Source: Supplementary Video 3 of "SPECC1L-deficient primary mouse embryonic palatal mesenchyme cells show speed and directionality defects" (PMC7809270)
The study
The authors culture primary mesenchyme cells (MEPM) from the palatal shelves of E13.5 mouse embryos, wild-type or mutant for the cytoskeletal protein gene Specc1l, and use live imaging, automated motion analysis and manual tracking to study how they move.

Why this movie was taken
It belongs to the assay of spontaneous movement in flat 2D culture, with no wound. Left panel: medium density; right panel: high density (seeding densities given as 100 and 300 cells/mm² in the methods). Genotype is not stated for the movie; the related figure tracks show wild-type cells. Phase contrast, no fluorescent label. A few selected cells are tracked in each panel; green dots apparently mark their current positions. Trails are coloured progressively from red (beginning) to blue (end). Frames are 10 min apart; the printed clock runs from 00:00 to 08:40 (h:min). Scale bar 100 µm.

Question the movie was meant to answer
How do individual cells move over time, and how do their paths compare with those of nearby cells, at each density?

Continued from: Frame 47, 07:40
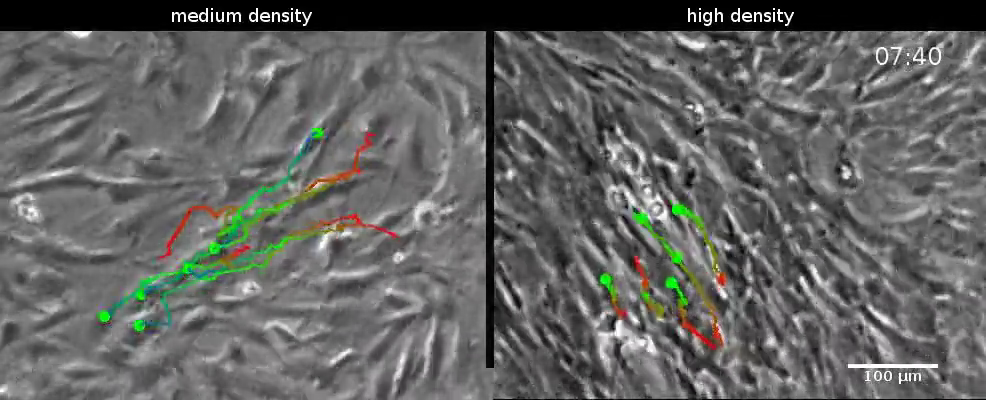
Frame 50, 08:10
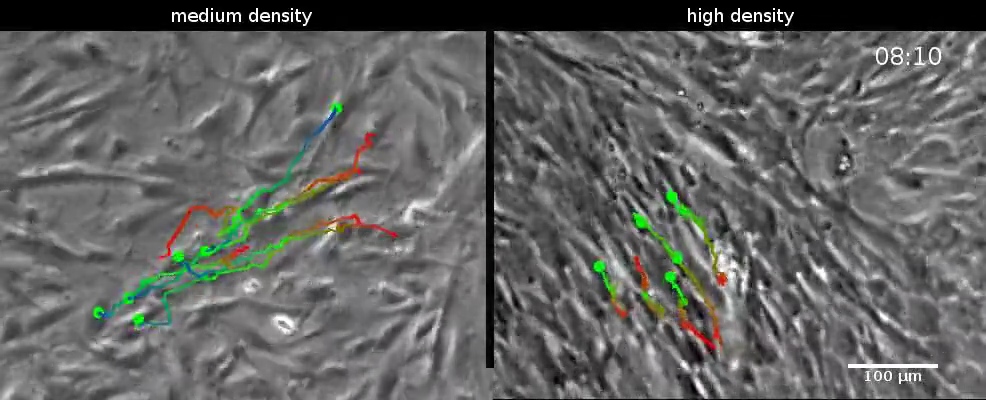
The crowded cells rapidly re-form their array after division, while the lone medium-density cell keeps its heading. The rounded bodies ahead of the marked sisters elongate from 07:50 and become slender strands along the shared axis by 08:00, presumably as adhesions re-form under neighbour confinement. Both sisters stay put meanwhile, so these divisions cause no lasting displacement, though a brief push at 07:40 remains possible. The other three visible marked cells creep about 8–16 µm the same way. The two larger shifts peak at different times, so this is weak evidence for coordination. Beside an old trail, another cell rounds up by 08:00 and becomes irregular by 08:10, possibly dividing.

At medium density, the lone cell covers about 35 µm by 08:00, then pauses. One opposing cell turns across the shared path for about 17 µm, so guidance there remains optional; the others advance about 7–14 µm. The lobed cell seen at 07:40 flattens by 08:00, consistent with division, while another becomes a bright ellipse, probably entering mitosis.

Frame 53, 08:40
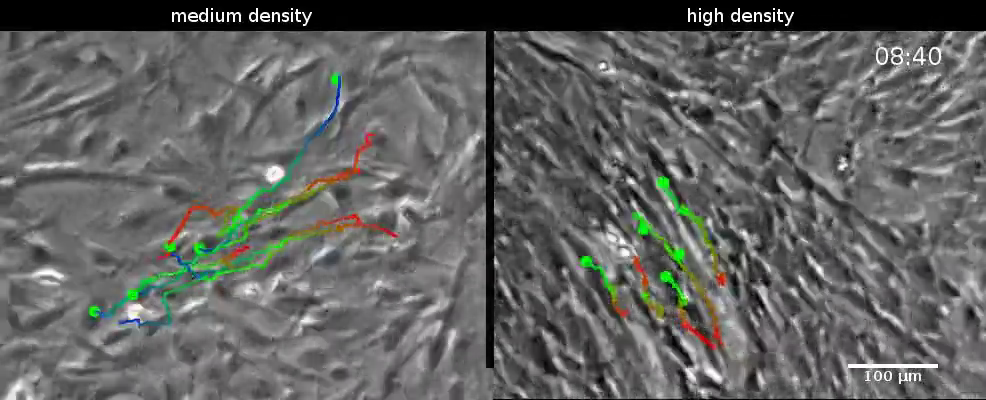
Division keeps interrupting migration, while the lone medium-density cell travels on. It covers about 36 µm by 08:30, then stops. Among the opposing cells, the lower leader advances about 22 µm, reverses and rounds up, probably entering mitosis; its marker vanishes over a bright sphere by 08:40. The others shift 4–14 µm. Another cell rounds up on the lone cell's old path.

In the crowd, a slender cell swells by 08:20, rounds, and forms two bodies along the shared axis by 08:40, consistent with division. A marked cell beside it shifts about 13 µm away after 08:30; a push is possible. Another creeps about 18 µm forward, while one sister slips back about 7 µm.

Overall, medium-density cells made long, persistent journeys in opposing streams, ending about 180–290 µm from where they began. Crowded tracks are shorter, about 40–140 µm net, and follow the array axis. Four of the five original crowded cells ended displaced the same way, though by different amounts and at different times; the fifth, lost after 07:30, ended displaced the opposite way. Alignment therefore constrains the axis more strictly than the direction.

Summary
Palatal mesenchyme cells probably crawl by repeated protrusion, adhesion and rear retraction, and crowding channels this movement. At medium density, marked cells soon kept long, persistent headings, with leaders and followers sharing routes by 01:30. Five travelled roughly one way while a sixth, after turning back by 02:40, moved past them near 04:10 and 05:10, slowing some but redirecting none for long. It then ran away from them until 08:30. Stalls and surges, as at 02:10 and 04:30, fit cycles of adhesion and rear release.

At high density, slender cells already lay in aligned arrays. Most jostled or shuttled along the shared axis, with occasional slides (03:20, 05:00), and gained ground slowly. One was an exception: from 02:10 to 05:30 it kept almost one heading for about 125 µm, then rounded by 05:50 and gave two separating daughters by 06:10. Division thus interrupted migration at both densities, and rounding clustered around 07:00 at medium density and 07:20–07:40 in the crowd. Daughters respread quickly, so both cultures kept their organisation.

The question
The movie answers partly. At medium density, cells took long paths, ending roughly 180–290 µm from their starts, and several neighbours followed nearly superimposed routes, forming streams without a wound. One cell went the opposite way through the same corridor (05:00, 07:00, 08:40). At high density, paths were shorter, roughly 40–140 µm net, and largely confined to the array axis. Step by step, neighbours often disagreed (02:10, 05:30), yet four of five ended displaced the same way (08:40); the fifth ran oppositely early on and was lost after 07:30. Neighbours therefore share routes at both densities, but not always direction. Only six and five selected cells, one field each and unstated genotype prevent general conclusions.

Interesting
1. Opposing medium-density cells slowed near one another, then passed (04:10, 05:10). In culture, most collisions between migratory frog neural crest cells end with the cells stopping and moving apart (PMC4552721), so contact inhibition may be weak or transient in these crest-derived cells. Confidence is low to moderate, because contact was unresolved. Labelling membranes and actin, then comparing many collisions with free cells, would test it; perturbing N-cadherin (PMC4552721) or Eph–ephrin signalling (PMC6113226) could identify the contact signal.

2. The marked crowded cell's daughters separated along the array axis (06:10–06:30), as did other crowded divisions (07:30, 08:40), whereas one medium-density cell divided across its neighbours' paths (07:20). Retained adhesions and retraction fibres, which can guide spindles in other cells (PMC7521479), or confinement by neighbours may bias the division axis. The separation is clear; the mechanism is a guess. Spindle angles could be measured with histone and membrane reporters on adhesive lines, with and without neighbours, and after cutting retraction fibres.

3. Most crowded tracks ended displaced one way, and one bright particle shifted roughly 60 µm in a similar direction over the movie. A second bright spot moved about twice as far as the first by 04:00, and cell texture shifted differently in different patches, so a uniform drift of the field cannot explain it all. Patches of the sheet may be flowing; confidence is low to moderate. Substrate-bound beads, whole-field tracking and traction microscopy would test this.

